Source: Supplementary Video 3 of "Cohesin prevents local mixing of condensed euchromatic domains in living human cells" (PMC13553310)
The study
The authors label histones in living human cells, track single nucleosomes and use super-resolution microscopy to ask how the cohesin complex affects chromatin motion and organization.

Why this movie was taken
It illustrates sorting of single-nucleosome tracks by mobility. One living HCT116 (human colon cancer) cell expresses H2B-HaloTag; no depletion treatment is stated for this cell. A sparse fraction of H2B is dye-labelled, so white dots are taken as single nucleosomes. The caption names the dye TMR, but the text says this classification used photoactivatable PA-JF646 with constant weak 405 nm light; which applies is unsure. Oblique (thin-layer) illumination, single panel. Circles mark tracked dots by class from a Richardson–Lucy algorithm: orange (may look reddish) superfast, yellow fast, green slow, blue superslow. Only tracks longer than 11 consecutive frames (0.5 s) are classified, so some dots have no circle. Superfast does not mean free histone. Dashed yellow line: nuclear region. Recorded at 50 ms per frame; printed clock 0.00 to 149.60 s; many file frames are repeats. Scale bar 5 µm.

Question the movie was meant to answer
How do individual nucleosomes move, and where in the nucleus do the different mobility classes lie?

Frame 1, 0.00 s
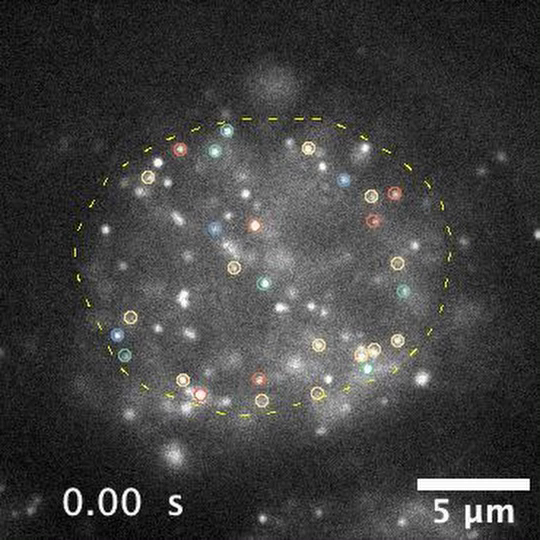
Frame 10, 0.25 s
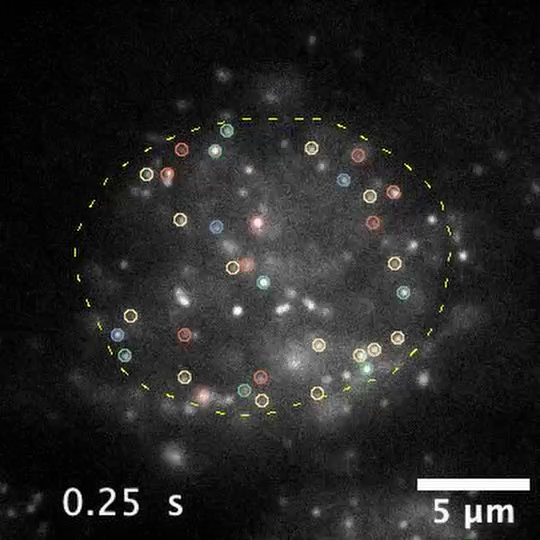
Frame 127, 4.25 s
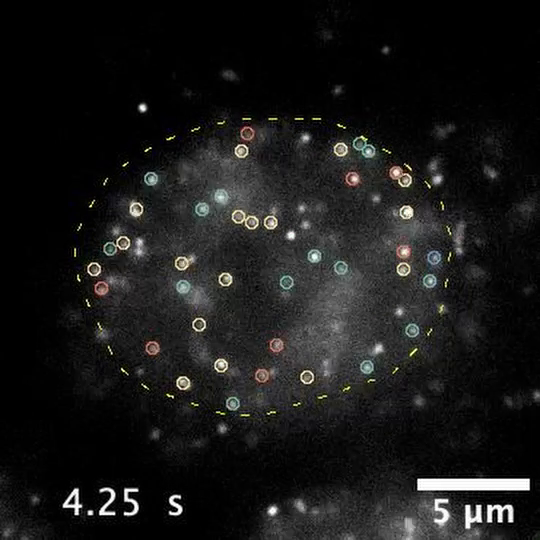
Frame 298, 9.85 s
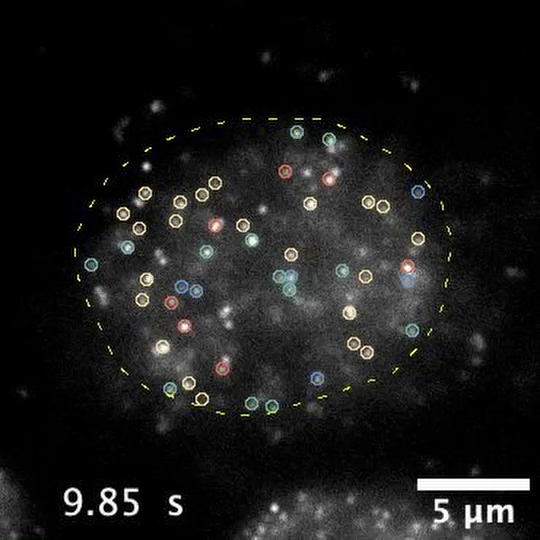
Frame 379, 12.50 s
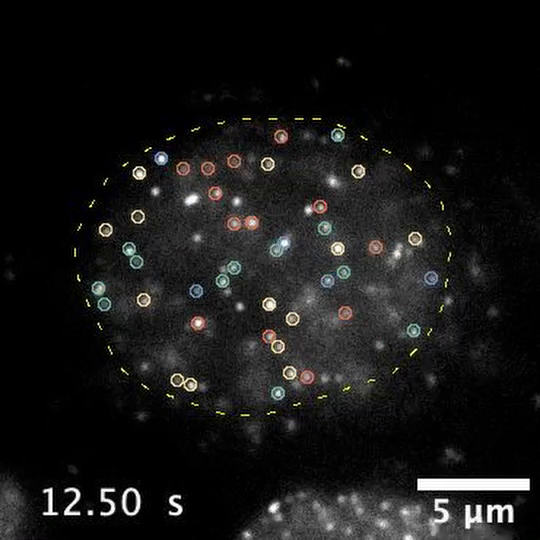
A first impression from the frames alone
Local restraint has a memory over a scale of about 0.3 µm lasting beyond a minute. From the notes' tabulation, restrained nucleosomes within about 0.3 µm of another restrained one seen more than a minute away in time are about twice as common as those near freer ones. Different molecules therefore report a shared local property. Established work describes chromatin domains of a few hundred nanometres, so this could be their mobility signature. The broad rim and interior map could produce part of the effect, which needs separating from true domain-scale memory.

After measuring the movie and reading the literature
Slow chromatin zones stay put in one nucleus
In the one living cancer-cell nucleus that could be tested, slow-moving nucleosomes reappear in the same places over a minute apart, but those places are mostly micrometre-wide zones, and no separate memory at 0.3 µm could be shown.

First, what could not be tested: this is one nucleus in one movie. None of the three other movies opened lasts beyond about 5 s, so neither repetition nor RAD21 dependence of a minute-long memory was examined.

In this nucleus, chromatin has a lasting geography of mobility. Slow nucleosomes form a thin shell along the edge and two patches near the centre; freer ones fill the space between. Dyes appear and bleach, so places are sampled by different molecules, yet maps from the first and last 45 s correlate at 0.69-0.72 (interior 0.71-0.81).

The first reader's number holds. Among 4,080 pairs under 0.3 µm and over a minute apart, a restrained neighbour is 1.96 times as common beside a restrained nucleosome as beside a freer one; full shuffling gives 1.00. Returning molecules are visible at short lags, but beyond 60 s close pairs are not in surplus. The label reflects physical motion: interior mean squared step halves where other molecules, over a minute away, were mostly restrained.

The 0.3 µm scale is not shown. Similarity declines smoothly to zero near 2 µm (length about 1.1 µm, 0.7-2.2). Rim distance alone reproduces 1.62; shuffling inside 1 µm tiles within rim bands reproduces 1.84 (1.72-2.00), which includes nearly all of the effect. Against this, Gaussian maps of 1.0 and 0.7 µm and 1.5 µm tiles leave clear residuals. The reader's refuting condition is thus met only with fine conditioning, and some structure below 1 µm exists. It may be patch edges or weak domain memory; planted strong domains were detected, weak ones mostly not, in an approximate control.

The cause is untested. Lamina-bound chromatin at the edge and perinucleolar or near-envelope chromatin in the patches are inference. The edge slowing was not significant in either Video 2 nucleus, so I do not extend the shell to other cells.

The source paper maps class centroids and notes faster classes in the nucleoplasm, without a time-and-distance analysis in the passages read; its figure images were unavailable. Hi-D already reports 0.3-3 µm mobility areas and a slow periphery (PMC7168861); another study argues against large-scale separation (PMC10954219). What is left as new is modest: in one cell, single-nucleosome mobility zones stay in place over the two-and-a-half-minute movie. More cells, markers and the authors' full tracks would settle the rest.

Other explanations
1. True 0.3 µm domain memory on top of the map (about 12%). For: residuals under 1.0 and 0.7 µm Gaussian maps and 1.5 µm tiles. Against: not significant in 0.75-1 µm tiles; smooth decay over about 1.1 µm. Sub-µm patch edges give the same residuals.
2. Same molecule re-tracked, or a lasting immobile spot (under 5%). For: seen at short lags; the <0.1 µm residual fits it. Against beyond 60 s: no excess of close pairs, and the effect persists at 0.15-0.3 µm (0.53 versus 0.28).
3. Artefact (about 5-8% as main cause). Brightness: AUC near 0.5. Projection of motion on a steep surface, a caution in PMC10954219, predicts smaller motion across the edge: radial/tangential rms is 36/42 nm (superslow) and 46/49 nm (slow) within 0.5 µm, slightly in that direction, but circles are pixel-rounded, so a small part is not excluded. Classes borrowed from neighbours: Methods state own-trajectory MSD at 0.5 s, and steps differ by class in the same setting.
4. Drift: best early-late offset 0-0.2 µm; it would blur fine structure, so it could also hide domain memory.

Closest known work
Nearest opened: PMC7168861 (Hi-D, Genome Biol 2020; passages read): nuclear chromatin mobility partitioned into 0.3-3 µm areas, slow population almost only at the periphery, mobility rising over the first 1 µm. Same: mobility geography of this size. Differs: dense flow-based maps. Left as new here: single nucleosomes sampled over a minute apart show the zones staying in place, in 1 nucleus.
PMC10954219 (Wagh et al. 2023; passages read): cites earlier maps of low-mobility states at the periphery and perinucleolar regions and a separate fast/slow chromatin model; itself argues that single H2B molecules switch states in seconds without large-scale separation. Its separation claim is in tension with this nucleus.
PMC13553310 (source; opened): static centroid map, no time test found.
Abstract only: PMC5987180 (correlated neighbouring microdomain motion); PMC11099156 (nucleosome diffusion versus chromatin density).
Not readable: the 2019 PNAS fast/slow chromatin paper (supplement reference 26; the id tried was from memory) and the preprint PMC13001505. Either could already hold part of this.

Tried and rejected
Same-molecule recurrence beyond 60 s. Brightness and drift. Projection at the edge: at most small. Rim-only explanation: insufficient, 1.62 versus 1.96.
Also measured: interior restrained fraction correlates with track density (r 0.43), so packing or sampling may be linked; not resolved. Edge restrained fraction varied over time, 0.51 to 0.69 and back to 0.52 in 25 s windows. Superslow alone is weaker (r 0.11 and 0.16 below 0.3 µm, lag >60 s). Fast versus superfast: r about 0.04 below 0.5 µm.
Video 2, 5 s, rim-corrected r: control 0.00 (38 pairs) at 0.15-0.3 µm, 0.26 (119) at 0.3-0.6; depleted 0.01 (53), 0.23 (164). Time-separated pairs only: control -0.12 (28), 0.46 (38); depleted 0.04 (43), 0.12 (62). Inconsistent, not interpreted; nuclear motion not removed. First detector run gave no output.

